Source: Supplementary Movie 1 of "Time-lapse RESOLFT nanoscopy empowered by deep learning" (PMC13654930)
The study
The authors film living human cells by RESOLFT, a super-resolution method using reversibly switchable fluorescent proteins. They test whether deep-learning restoration lets them record with less light or fewer scan steps.

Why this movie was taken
It tests time-lapse imaging with a reduced dose of the light that switches the fluorophore on, which gives noisy raw images, followed by denoising with an unsupervised network (HDN). The cells are U2OS (printed as "U20S") expressing OMP25-rsEGFP2, which labels the mitochondrial outer membrane. There is one channel, shown from black through blue to white as signal increases. The first frame is a wide view labelled "Raw" (before denoising), scale bar 10 µm; the movie includes denoised images and ends on an enlarged region, scale bar 2 µm, with a white arrow added by the authors. The series has 130 time points, 6 s apart (about 13 min). The printed number is the time-point index (0 to 129), not seconds. The file has more frames than time points, so some may be held or replayed.

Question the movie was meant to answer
What do individual mitochondria do over the recording, in shape and in relation to their neighbours, and how does image quality hold up?

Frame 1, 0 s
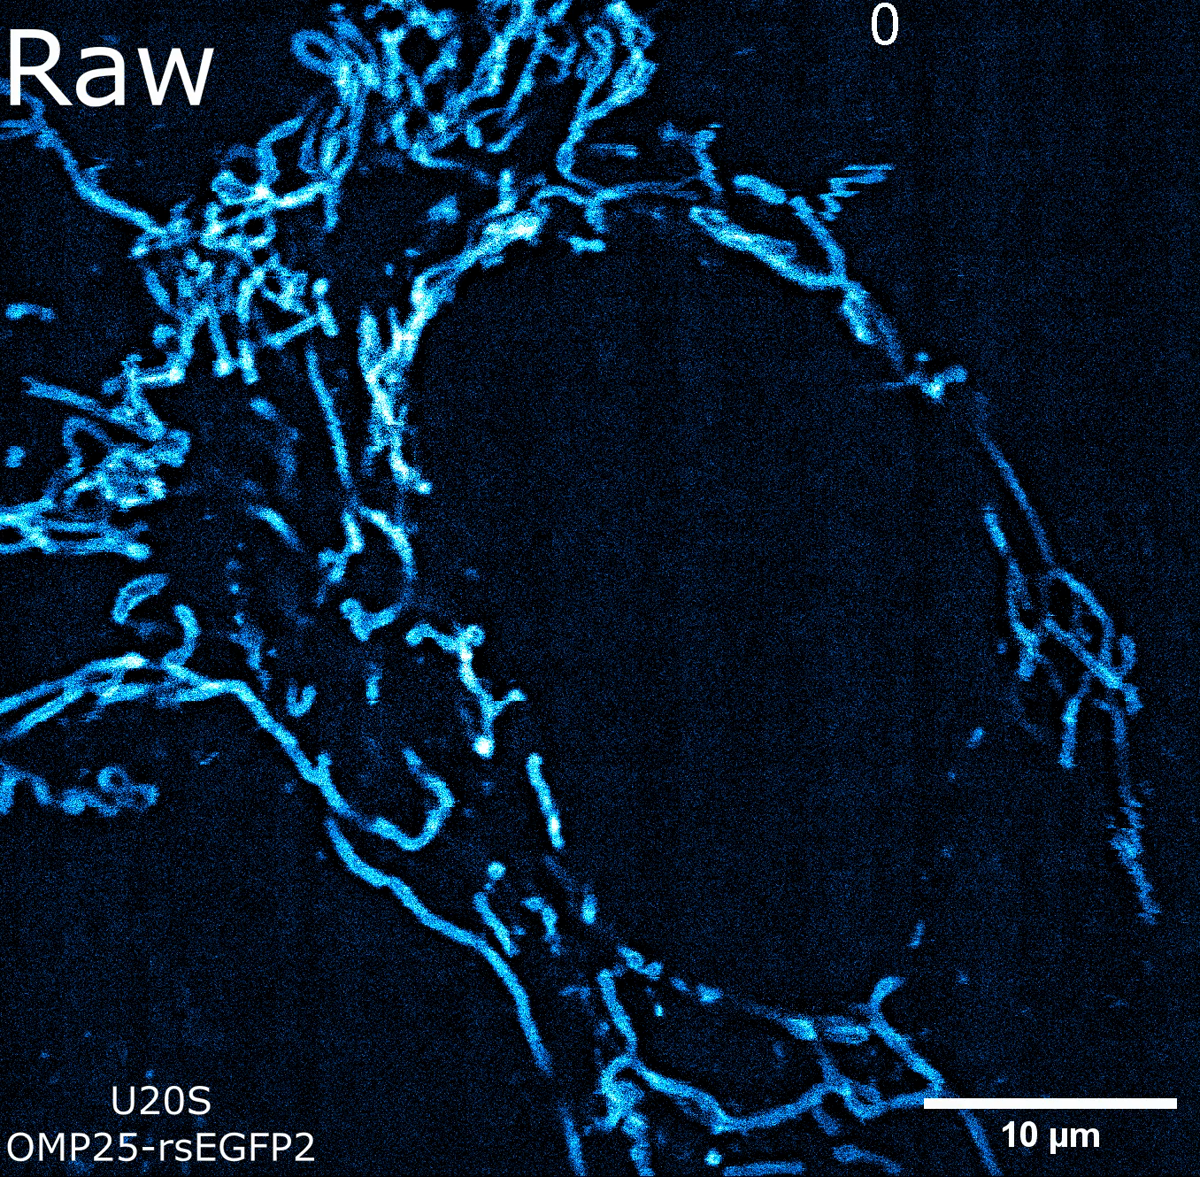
This human osteosarcoma cell keeps its mitochondria as a network of tubules that continually rebuilds itself. In mammalian cells, kinesin and dynein pull mitochondria along microtubules, mitofusins and OPA1 fuse their outer and inner membranes, and DRP1, often at ER contacts, constricts and divides them. This mixes contents and matches the network to energy demand and stress. OMP25 is anchored in the outer membrane, so rsEGFP2 outlines each organelle's surface; some tubules and loops accordingly show brighter edges and a dimmer core. The recording asks whether reduced switching light still allows individual mitochondria to be followed for 13 minutes.

At the start, the network is mostly tubular, with no sign of wholesale fragmentation. Mitochondria curve around a large unlabelled oval, almost certainly the nucleus, and crowd into a dense mesh on one side of it, while long, sometimes branched tubules run through thinner cytoplasm. Short rods, hooks and dots lie between them; these could be separate organelles or parts of tubules crossing the focal plane. Touching tubules are not necessarily fused, since one still cannot show shared membrane. A few zigzag outlines beside the nucleus suggest mitochondria that moved while the image was still being scanned (the authors circle similar stepped outlines as motion artefacts in a companion movie), so some are probably already mobile.

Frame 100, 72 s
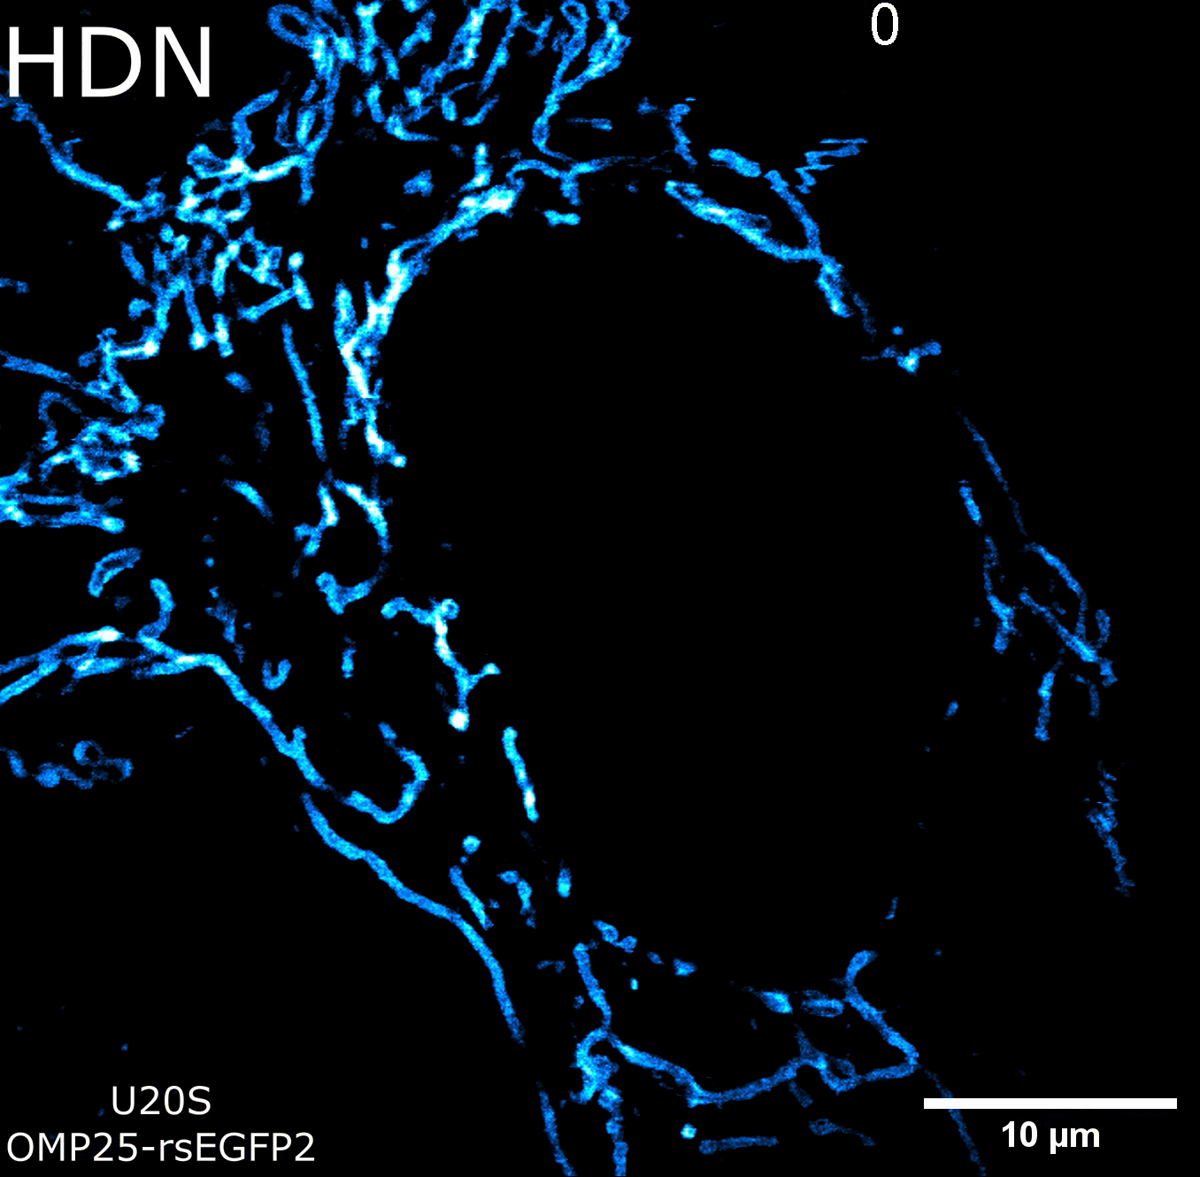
The mitochondria have not had time to do anything: the time-point counter still reads 0, so this is the same instant after HDN denoising, and the uniform shift of the whole network is a change in framing, not transport. The same branches, hooks and loops recur around the nucleus, and several tubules still show paired outer-membrane edges with a dimmer core.

The comparison matters for judging fission later. Dim mitochondria, probably thin or partly out of focus, lose signal along with the background. On the far side of the nucleus, the faint tubule joining the small basket of mitochondria to the jagged one beyond it is continuous in the raw image but interrupted here. That gap is not division; a real DRP1-type cut should appear between successive time points, ideally in a bright tubule whose new ends then separate. The zigzag outlines survive denoising, so they are not random noise, which fits mitochondria moving during the scan.

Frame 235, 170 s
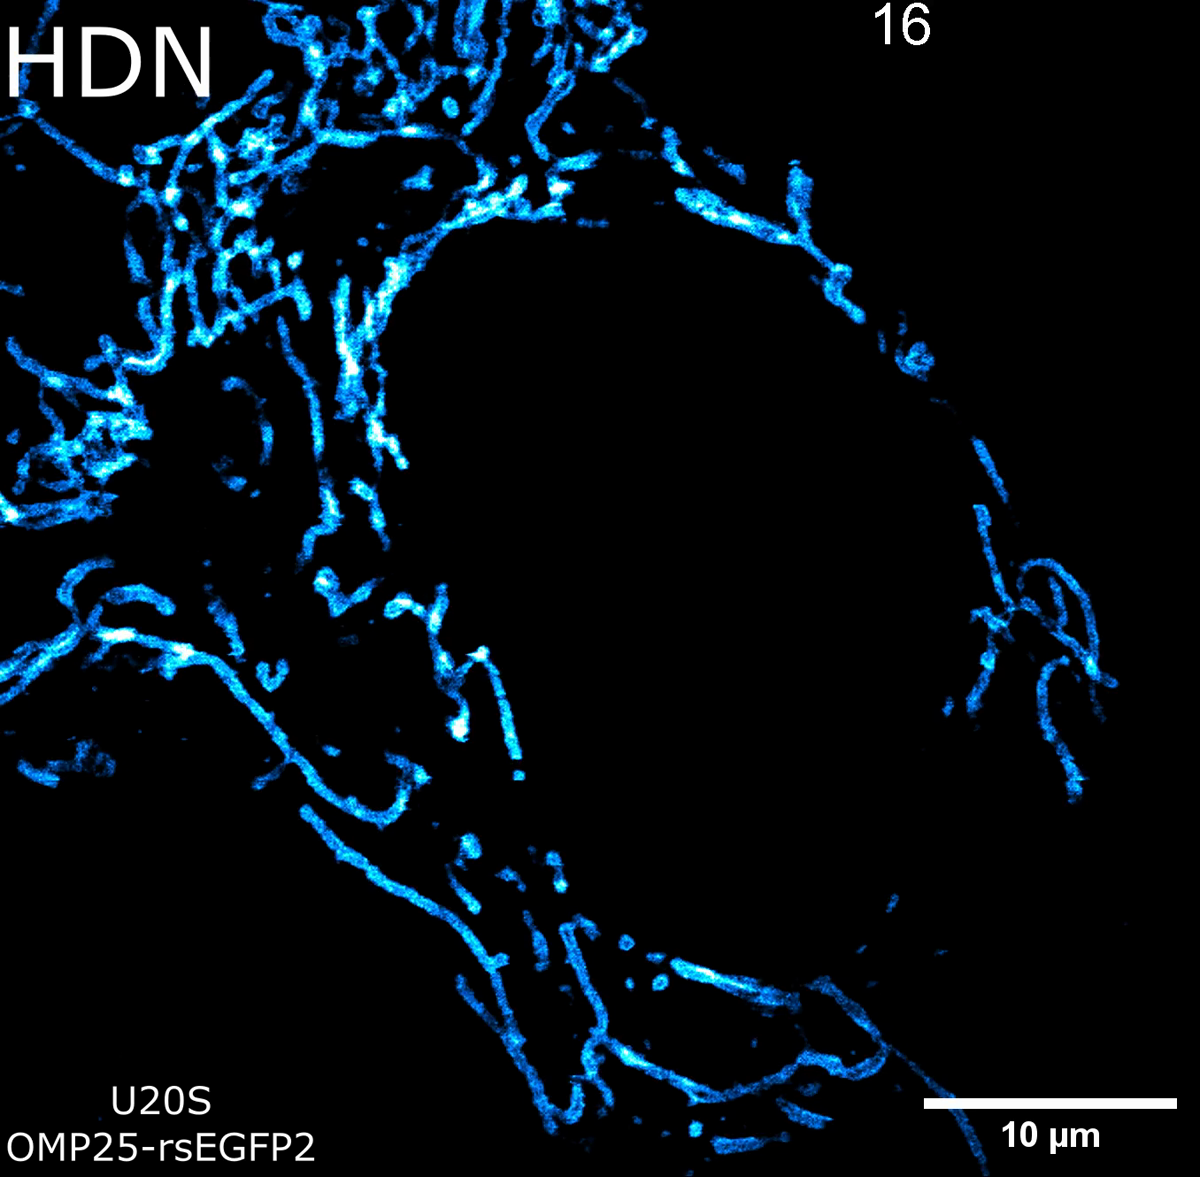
The mitochondria are now moving and remodelling while staying mostly tubular. All of this fits into 16 time points, about 96 s, because the counter only starts to advance partway through. The dense mesh sends a tubule across the empty cytoplasm toward the mitochondria at the nuclear rim. It is partway over by time point 6 and spans the gap by 11, several micrometres in under a minute, a speed that fits motor-driven pulling along microtubules, probably by kinesin or dynein.

The clearest candidate fusion is in the long mitochondrion that runs along the near side of the nucleus. A gap with at most a faint trace separates its main part from its curved tail through 10; a thin neck joins them at 11 and fills to near tubule width by 16. A pre-existing tether filling out would look similar. Meanwhile a short side branch of the same mitochondrion comes away from its base and is a free curved rod by 11, a candidate fission. A short rod beside the nucleus also reaches the tip of a branched mitochondrion at 16, but contact alone does not show merged membranes. A long rod and the hook below it are linked only by a dim, fluctuating trace.

One zigzag mitochondrion becomes a smooth rod, then settles upright along its neighbour's branch, supporting movement during scanning as the cause of its jagged outline.

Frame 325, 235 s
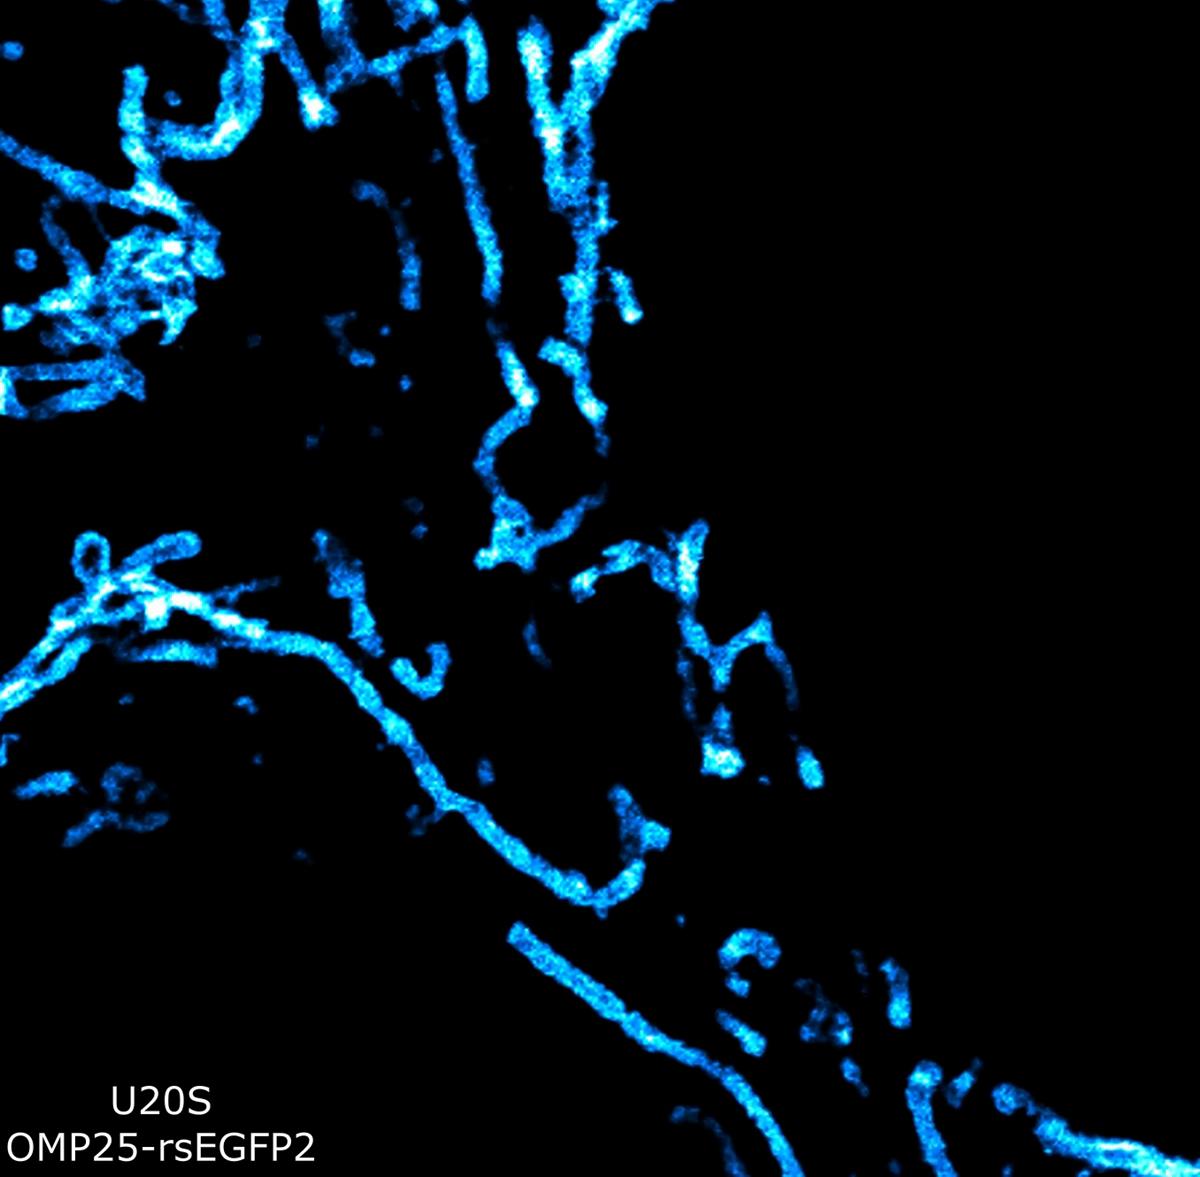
The mitochondria keep changing partners. The tubule that had crossed from the mesh to the nuclear rim parts by time point 18, leaving a short stub at the rim, so that link lasted only about 40 s. Between 28 and 30 the mesh sends out another thin tubule of about 4 µm, half extended at 29 and touching the rim at 30. Growth at roughly 0.3 µm/s fits the thin dynamic tubules that KIF5B pulls along microtubules in other mammalian cells (PMC7478960), though a tubule entering focus could look similar.

In the cluster on the long nuclear-rim mitochondrion, the free curved rod docks around 21-22 and becomes a blunt finger. Beside it, a curved tubule on a thin stalk shortens while its two outer-membrane walls spread apart, making a small closed loop by 21. That sequence fits an end rounding up better than a thin branch curling.

The link between the long rod and its hook stays dim and fluctuating, so it shows neither fusion nor division. The hook's other end meets the V-shaped mitochondrion below, which has become a branched star reaching an arm toward the neighbouring rod; together they nearly enclose a ring. The rod beside the nucleus fades along its length, leaving a brighter end piece: possible fission or a dip out of focus.

The present enlargement is magnification, not mitochondrial swelling.

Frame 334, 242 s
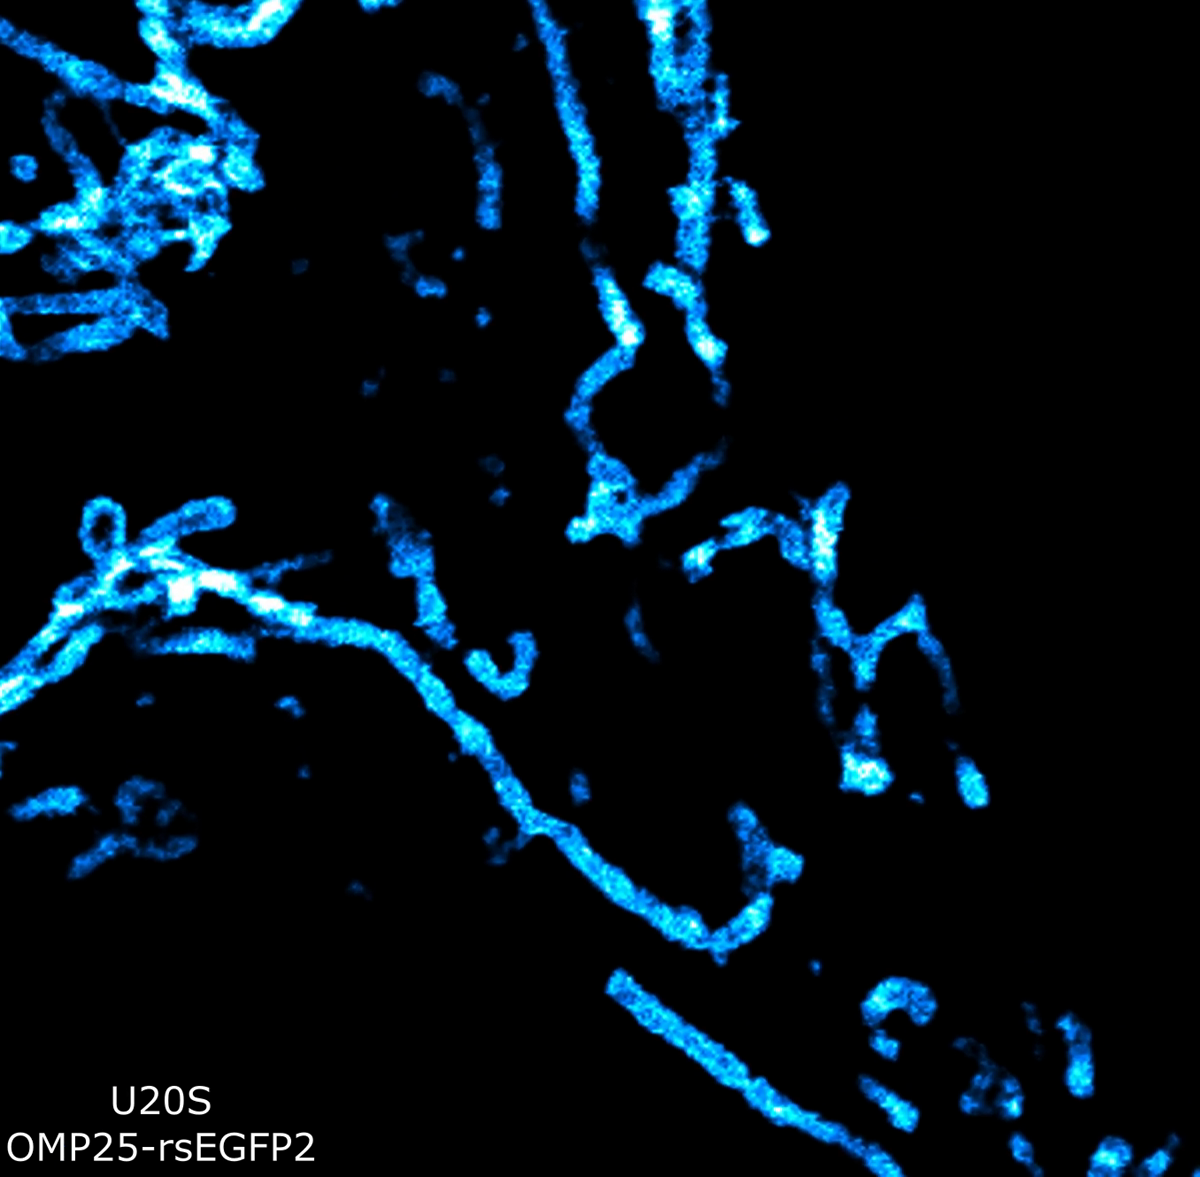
The mitochondria do nothing new here: every tubule, gap and loop keeps its shape and its relation to its neighbours while the view enlarges, so the movie is almost certainly holding one time point. Given how far tubules moved within single minutes earlier, a stillness this complete across the cell is not a pause in transport.

The held view does sharpen two open questions. Dim outer-membrane signal lies in the gap between the long rod and its hook, so the two may still be joined by a thin or out-of-focus stretch; a completed division is therefore not established. The star-shaped mitochondrion has a small unlabelled hole at its hub, which suggests its arms meet around a tiny loop, or that the outer membrane there outlines a bit of unlabelled interior. Its long arm and the neighbouring rod still stop short of each other, leaving the ring open, and they remain a pair to watch for contact.

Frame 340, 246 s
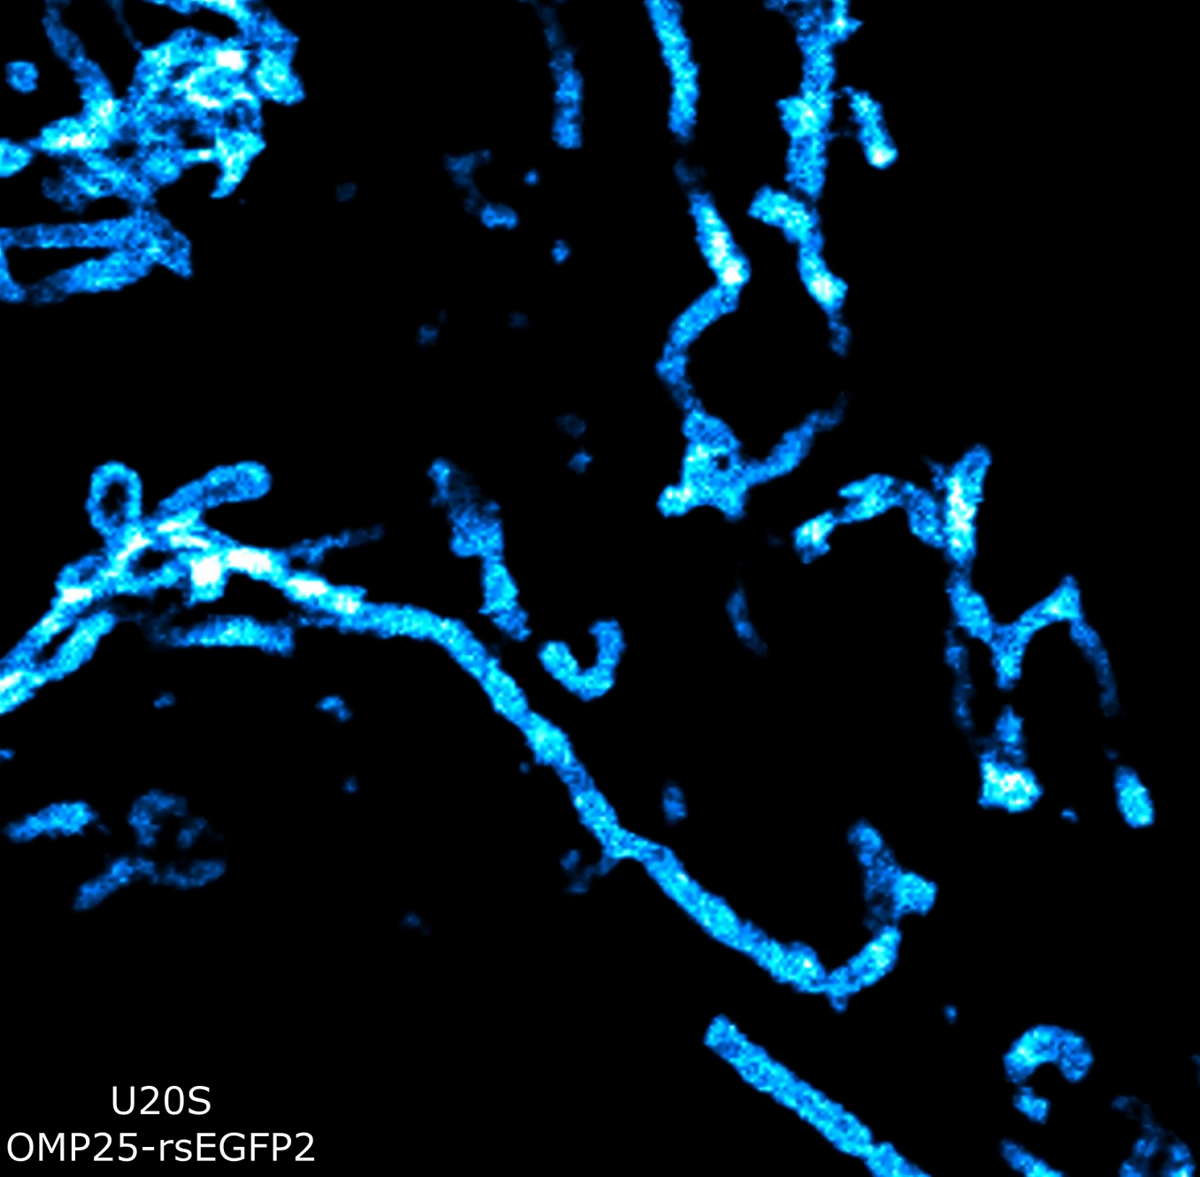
The mitochondria remain at the same held moment: nothing moves, joins or separates as the view closes in on the nuclear rim, so the gap between the long rod and its hook and the open ring beside the star-shaped mitochondrion are still unresolved. This stillness says nothing about how mobile the organelles are.

The closer view fits the small loop in the nuclear-rim cluster being a rounded mitochondrial end. Its wall looks thinner than the tubules next to it, while its unlabelled centre is wide. Because OMP25 marks only the outer membrane, one rounded or swollen end seen in section would give this outline, with two opposite membranes around an unlabelled interior. A thin tubule bent back on itself remains possible. If the loop later uncurls into a tubule, that would favour bending; if it relaxes into a blunt tip, that would favour swelling.

